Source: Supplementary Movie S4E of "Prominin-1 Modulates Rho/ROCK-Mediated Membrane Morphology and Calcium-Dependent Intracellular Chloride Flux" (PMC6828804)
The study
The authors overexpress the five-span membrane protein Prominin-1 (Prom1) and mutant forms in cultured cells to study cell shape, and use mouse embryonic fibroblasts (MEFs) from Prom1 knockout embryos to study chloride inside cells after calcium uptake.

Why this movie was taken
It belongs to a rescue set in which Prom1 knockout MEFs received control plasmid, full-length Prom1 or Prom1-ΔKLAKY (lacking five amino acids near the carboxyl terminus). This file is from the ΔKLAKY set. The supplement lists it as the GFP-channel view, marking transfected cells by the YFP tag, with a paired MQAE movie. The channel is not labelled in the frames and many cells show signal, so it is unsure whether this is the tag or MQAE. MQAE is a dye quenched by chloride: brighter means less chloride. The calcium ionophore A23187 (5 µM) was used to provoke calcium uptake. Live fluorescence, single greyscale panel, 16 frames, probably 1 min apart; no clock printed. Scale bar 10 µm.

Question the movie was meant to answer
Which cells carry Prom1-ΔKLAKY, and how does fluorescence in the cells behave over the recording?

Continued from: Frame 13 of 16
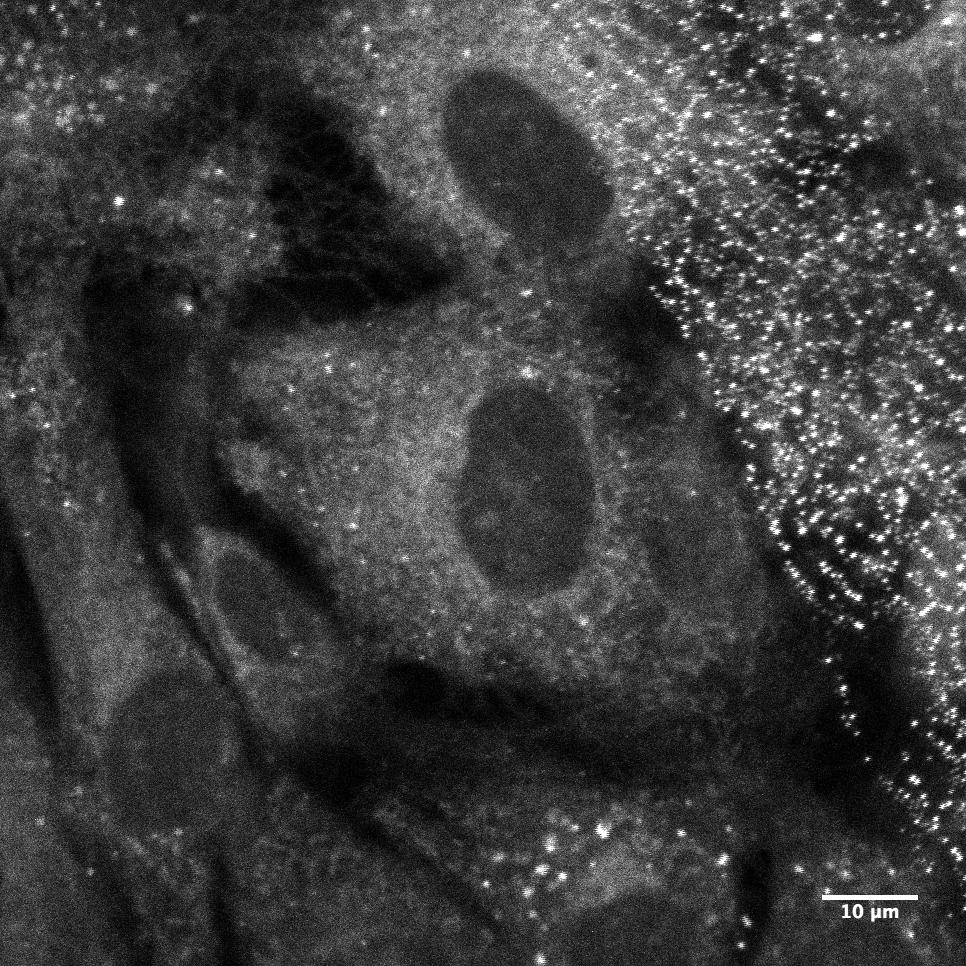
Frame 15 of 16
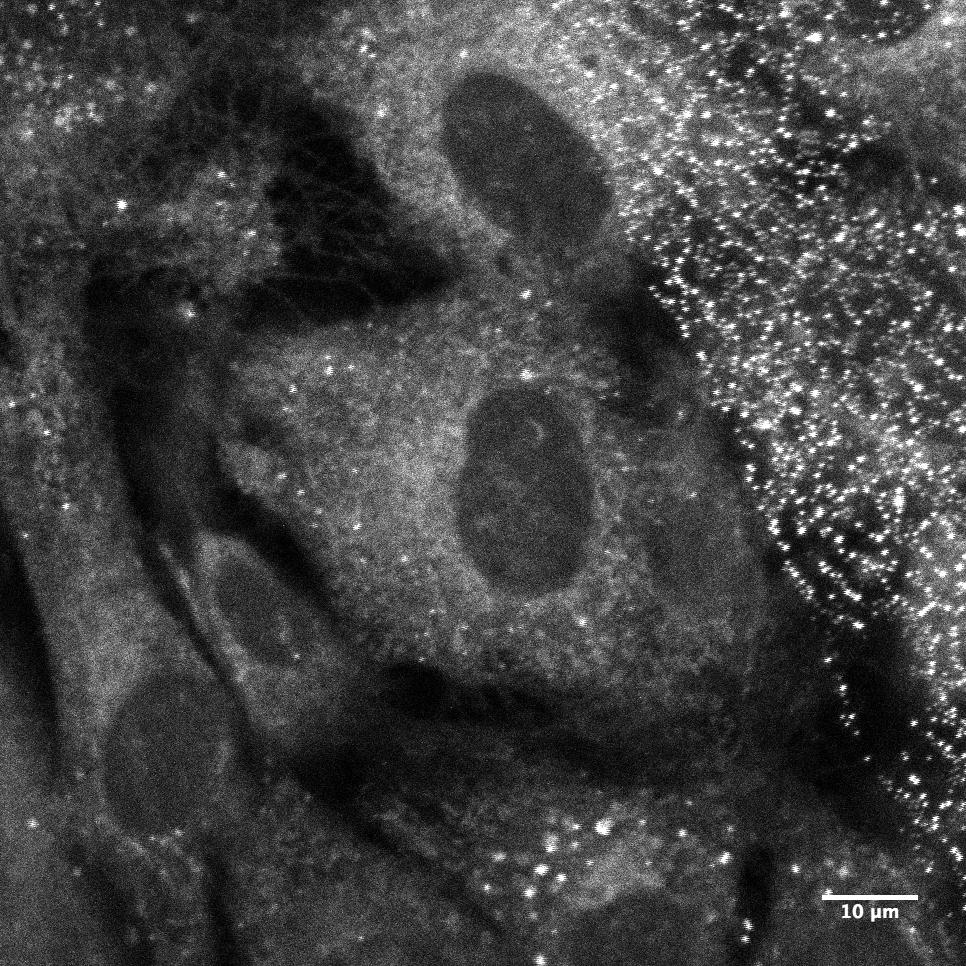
The central, ΔKLAKY-positive fibroblast's nucleus now shows a small curved line, about 2 µm long, well inside the end nearer the upper cell and several micrometres from the nuclear edge. It was absent two frames ago, first appeared as a faint ring, and is now an open arc. It is probably a fold or tubular invagination of the nuclear envelope carrying cytoplasmic signal inward; such tubes have been reported in mouse 3T3 and human dermal fibroblasts [PMC9243388]. It may have come into focus rather than formed now, and a link to calcium uptake would be a guess.

In the dark strip beside the lowest cell, the two small bodies approach again over both steps, from about 2.4 to 1.3 µm apart. This back-and-forth fits separately moving vesicles.

The untagged neighbour keeps its dense puncta and marginal chain almost in place, consistent with anchored structures. MQAE signal rises by about 8–10% in the cytoplasm and nucleus of the tagged central cell and in the cytoplasm of the untagged cell to its left. The paired tag signal also rises by about a tenth, so focus could account for this step.

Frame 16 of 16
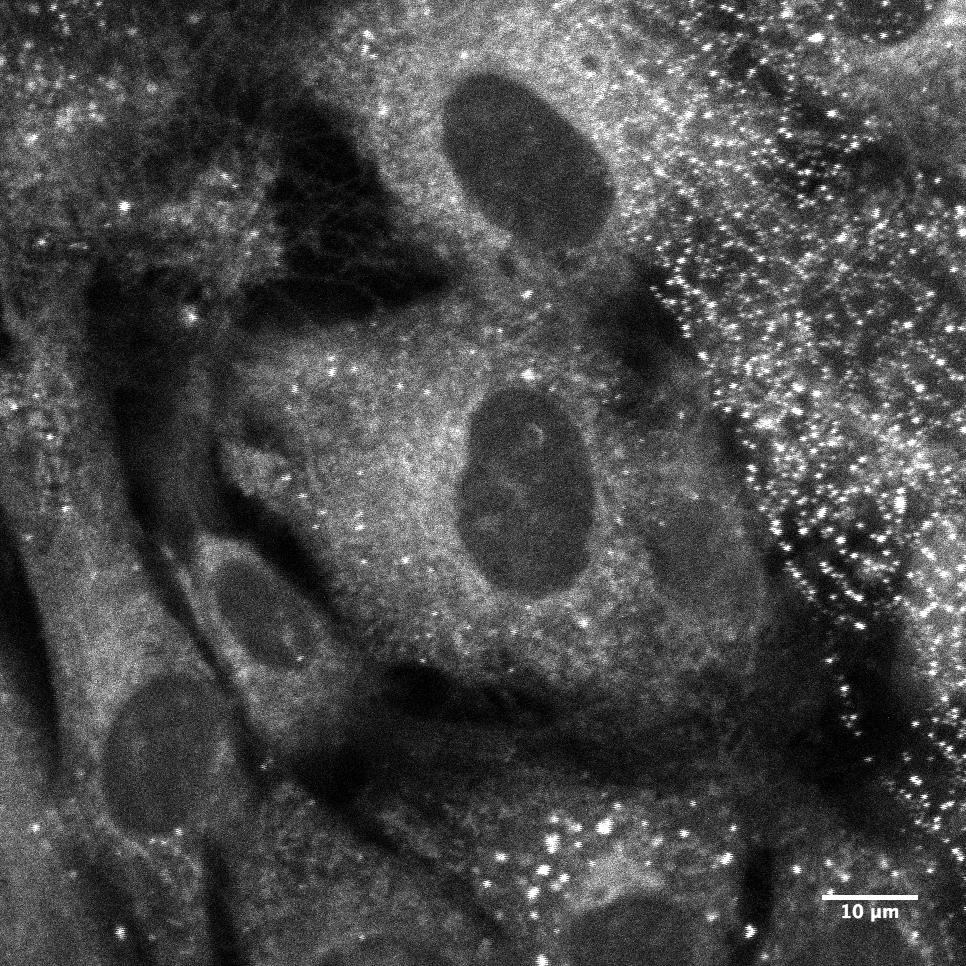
The fibroblasts end the recording intact and with the brightest MQAE signal so far: in the ΔKLAKY-positive central cell both cytoplasm and nucleus are about twice as bright as at the start, and the untagged cell to its left has gained slightly more. The paired tag signal ends a little below its starting level, so focus alone does not explain the doubling. It fits sustained chloride loss, but ongoing dye loading or a detection change limited to this channel would look the same, and the gain does not depend on the mutant.

The last step itself is partly focal. The upper, central and small neighbouring nuclei sharpen together, cytoplasm brightens more than most nuclei, and puncta on the untagged neighbour fade by about 15% without moving, as expected when focus returns toward mid-nucleus.

In the strip beside the lowest cell, the two approaching bodies now appear as one bright spot. They are probably vesicles that have met; fusion cannot be told from overlap.

The central nucleus keeps its size, and its arc is now a hooked, nearly closed outline. A nuclear-envelope fold cut at a slightly different depth remains likely. The fainter patches lower in the nucleus have been there for much of the recording and are probably nucleoli or similar nuclear structures.

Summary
In these Prom1 knockout fibroblasts, A23187 should raise cytosolic calcium, and opened chloride channels could then move chloride into or out of the cell. This file is probably the MQAE view, since nearly every cell shines, while the paired recording of the same field shows tag in only a few cells. At 0 min (frame 1), the cells were spread and intact, with granular signal around dark nuclei. Focus was disturbed and the scan was banded around 1–2 min, possibly during ionophore addition; other MQAE recordings of the set also dim at about this time.

From about 4 min, MQAE signal stayed above its start. In the ΔKLAKY-positive central cell, cytoplasm reached about 1.8 times its starting level at 6 min and 2.2 times at 15 min, with a dip around 9–11 min as focus shifted; its nucleus climbed almost steadily to 2.0 times. The untagged cell to its left gained slightly more. Tag signal in the central cell ended slightly below its start, so focus alone does not explain the rise. No cell rounded up, and the central nucleus stayed about 15 by 22 µm.

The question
Which cells carry Prom1-ΔKLAKY is answered by the paired view: the central cell strongly, including branched protrusions at its edges; the cell above it weakly, beside the nucleus; and a cell cut by the right margin. The cell with hundreds of puncta has only background tag and is not a carrier.

MQAE fluorescence roughly doubled in tagged and untagged cells alike, a direction that fits chloride loss. Central-to-left brightness changed little, from about 1.2 to 1.1. This movie therefore shows no gain that depends on the mutant. It cannot show whether ΔKLAKY restores the chloride response: dye loading, focus and the lack of calibration remain, and an untransfected knockout cell also brightened in its own recording.

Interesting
1. Puncta on an untagged knockout cell stay anchored and brighten. The marginal chain persists from frame 2 to frame 16, faintly in frame 1, and its contrast about doubles from frame 4 to frame 13, partly through focus. Similar puncta appear in an untransfected knockout cell in another MQAE recording, so they need no Prom1. They may be caveolae or small endosomes that hold dye. Anchoring is fairly sure; identity is not. Caveolin and endosome markers with TIRF would test this.

2. Perinuclear granules in the upper cell are coarse in frame 1 and smoother in frames 7 and 16, although its nucleus is sharp; the central cell changes little. Mitochondria may have changed shape or released dye during calcium loading. Confidence is low, because small depth differences remain. Z-stacks with a mitochondrial dye, with and without ionophore, would separate these.

3. The central nucleus shows a ring in frame 14, an arc in frame 15 and a hooked outline in frame 16. It may be a nuclear-envelope invagination; such tubes are continuous with the ER lumen and can act as calcium stores [PMC9243388]. Its presence is fairly sure; new formation is uncertain. Lamin and ER markers in timed z-stacks would test it.

